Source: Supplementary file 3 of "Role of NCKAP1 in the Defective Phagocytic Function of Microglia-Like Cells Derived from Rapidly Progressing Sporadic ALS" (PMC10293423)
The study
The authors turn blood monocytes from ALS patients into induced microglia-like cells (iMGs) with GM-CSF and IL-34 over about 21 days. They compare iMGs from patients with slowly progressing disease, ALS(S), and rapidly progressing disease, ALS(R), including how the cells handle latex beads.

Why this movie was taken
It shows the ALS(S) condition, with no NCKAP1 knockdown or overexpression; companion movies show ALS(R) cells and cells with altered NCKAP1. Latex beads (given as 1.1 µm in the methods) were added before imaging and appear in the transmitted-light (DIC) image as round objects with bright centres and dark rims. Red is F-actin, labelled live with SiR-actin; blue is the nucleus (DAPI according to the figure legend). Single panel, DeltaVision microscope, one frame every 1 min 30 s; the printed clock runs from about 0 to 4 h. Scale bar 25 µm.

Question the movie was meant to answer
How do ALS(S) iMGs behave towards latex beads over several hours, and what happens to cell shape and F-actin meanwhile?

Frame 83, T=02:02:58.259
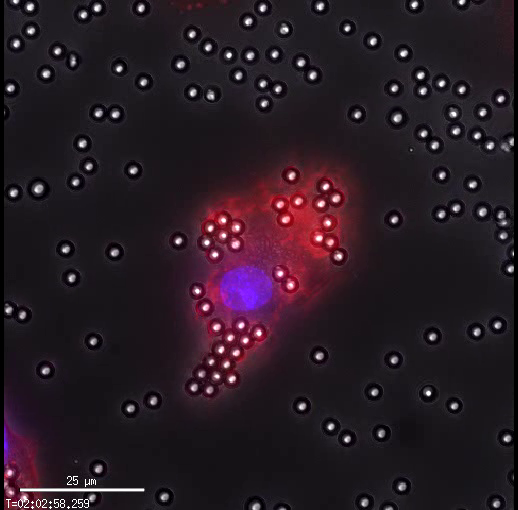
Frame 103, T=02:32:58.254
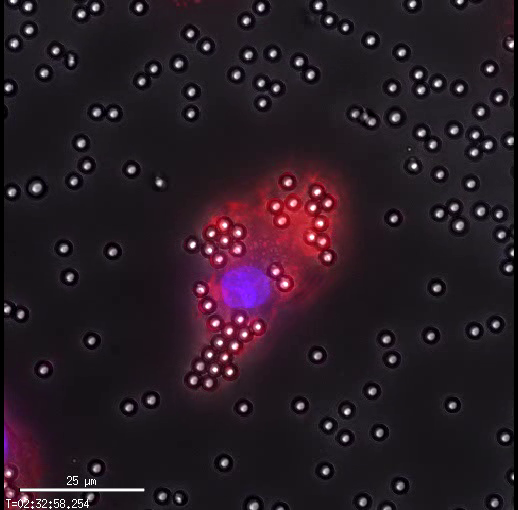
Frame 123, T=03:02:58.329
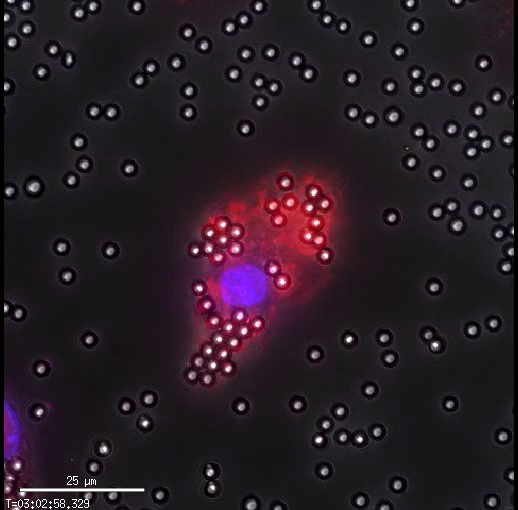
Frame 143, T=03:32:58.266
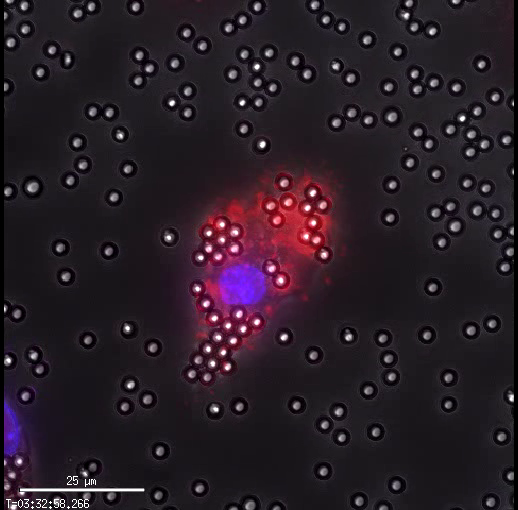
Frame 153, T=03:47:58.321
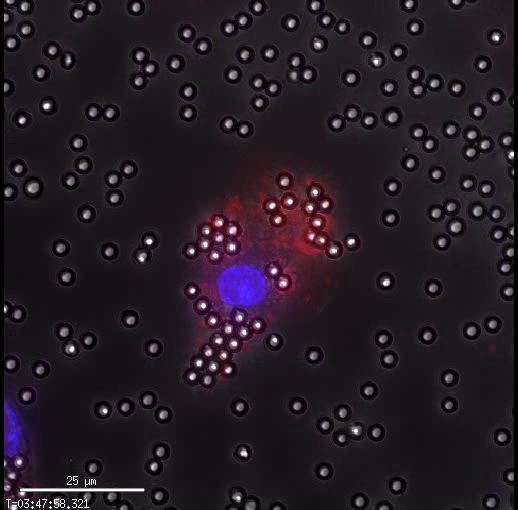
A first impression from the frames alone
Late-arriving beads fail to stick anywhere, so the capture plateau may come from the beads or medium, not the cell. Seen: beads arriving in the first hour mostly stay, both on the cell and on bare substrate. From about 2 h, and clearly after 3 h, many newcomers appear for a frame or a few and then vanish, both beside the cell and far from it. Meanwhile the older settled beads hardly change position. The summary explains the flat held count (about 36 at 57 min, 37 at 4 h) by lost processes, used-up receptors or a full surface. Inference: a shared loss of bead stickiness fits at least as well. Known: protein adsorbing from medium onto latex or glass can block non-specific adhesion. If this is right, the cell's capture rate cannot be read as phagocytic fatigue, which matters for any ALS(S) versus ALS(R) comparison.

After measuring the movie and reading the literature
Late beads stop sticking to this dish's glass
In this one movie, beads on bare glass settled in 36 of 122 countable sightings in the first hour but only 11 of 346 near the end, yet two companion movies do not show this fall and it does not by itself explain why the cell stopped gaining beads at about one hour.

Against the proposal first. If beads or medium lost stickiness with time, companion movies should show it. Neither of the two that could be measured does: the ALS(R) movie starts low on glass (0.047) and rises to 0.11, and the knockdown movie has no trend. A third could not be tracked. The tests that would decide, fresh beads at 3 h and cell-free wells, are not in the films.

The observation itself holds on glass in this dish. Far from the cell, beads settled in 36 of 122 counted events in frames 2-41, 34 of 264 in frames 42-121 and 11 of 335 in frames 122-154. The unit is a sighting, so one roaming bead can count repeatedly. Isolated beads behave alike. Late transient beads stay bright while stuck ones dim with focus, from which I infer that they hover without touching.

The description needs two corrections. Loose beads were there from the start, and they surge abruptly at about 3:02. The number settling per frame fell mainly at about one hour. The late effect is thus largely an influx of beads that do not stick, of unknown origin.

The cell's plateau is a separate matter. Held beads reach the mid-thirties by frames 36-44 and stay. Sightings near the cell drop sharply, also per area. In a first draft I took that as sufficient. It is not: after frame 41 there were still 36 genuine free-bead sightings near the cell, and at most one became a capture. In frames 42-121 it was 0 of 30, with 3.9 expected at the glass rate (chance 0.016). That hints at a loss specific to the cell, beyond anything shared with glass. The hint is weak: beads were sorted by eye after the fact, and the automatic count, 2 of 38, does not differ from glass (p=0.28). A full surface, used receptors, blocked access and fatigue cannot be told apart.

So the first reader is right that this plateau is not proof of fatigue, because glass retention also moved, but wrong to suggest a shared loss fits as well.

The paper does not report glass retention in the passages and figures I read. That particle history and delivery shape uptake is known. What remains is one practical point: bare glass is a free control, and by it these three movies differed from the start.

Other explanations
1) Bead/medium conditioning shared by glass and cell (about 20% as main cause in this dish). For: both retentions fall at about 1 h. Against: 0 of 2 companions; 0 of 30 at the cell against 34/264 on glass is more than a shared fall predicts.

2) Cell-side loss: fatigue, full surface or blocked access (about 50% as a contributor to the plateau). For: 0 of 30 by eye. Against: 2 of 38 automatically, p=0.28; cannot explain glass. SiR-actin loss at frames 145-151 is far too late to cause it.

3) Mixed beads, sticky ones captured first (about 30% contributor on glass). For: gradual fall with stable settled beads. Against slow build-up in the field: loose one-frame sightings were 0-1 at frames 111-114, so the late ones came from outside.

4) Convection, disturbance or release elsewhere at 3:02 as cause of the surge (about 40%). For: abrupt onset, 0.4 px stage step at frame 123, first mainly in the lower third. Against: step is tiny, clock continuous. MOESM4 and MOESM5 also have waves of loose beads at other times.

5) Crowding or site depletion on glass (about 10%). Against: isolated beads fall too; more crowded companions retain more late.

6) Detection or focus artefact (<5% on glass). Near the cell it matters: many 'sticks' are track breaks.

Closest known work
Nearest: PMC6351679 (opened in passages). Same: particle/medium history, through the initial protein corona, changes particle-macrophage association without a cellular cause. Differs: nanoparticles, bulk measurements, administration method varied, no glass control in the same field.

PMC3012653 (opened in passages): ISDD; delivery can be rate limiting and adhesion matters. Same principle; models delivery only.

PMC6138932 (opened in passages): polystyrene chemistry and corona alter Caco-2 association; nanoscale, 10-120 min.

Not opened (search results only): PMC5691049 (microspheres pinned on glass), PMC9465456 (time-dependent microglial phagocytosis).

Left as new: only the use of bare glass in the same movie to time bead retention, in one dish.

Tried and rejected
Rejected: my own 'few encounters explain the plateau', because genuine sightings near the cell after frame 41 still gave almost no captures. Rejected: apparent late return of cell sticking (3/14, p=0.014); by eye four of five such events after frame 41 are track breaks. Early automatic cell 'sticks' (20/85) are also inflated: in many of the 20 the bead was already there the frame before, so they are not used as the early capture rate; the net held gain (4 to 37 beads) is firmer but includes beads picked up from glass. Loose red mask replaced because the cell's glow inflated it. Hop size as diffusion measure too ambiguous at 90 s. Searches cover titles and abstracts only and found no same-movie glass control.

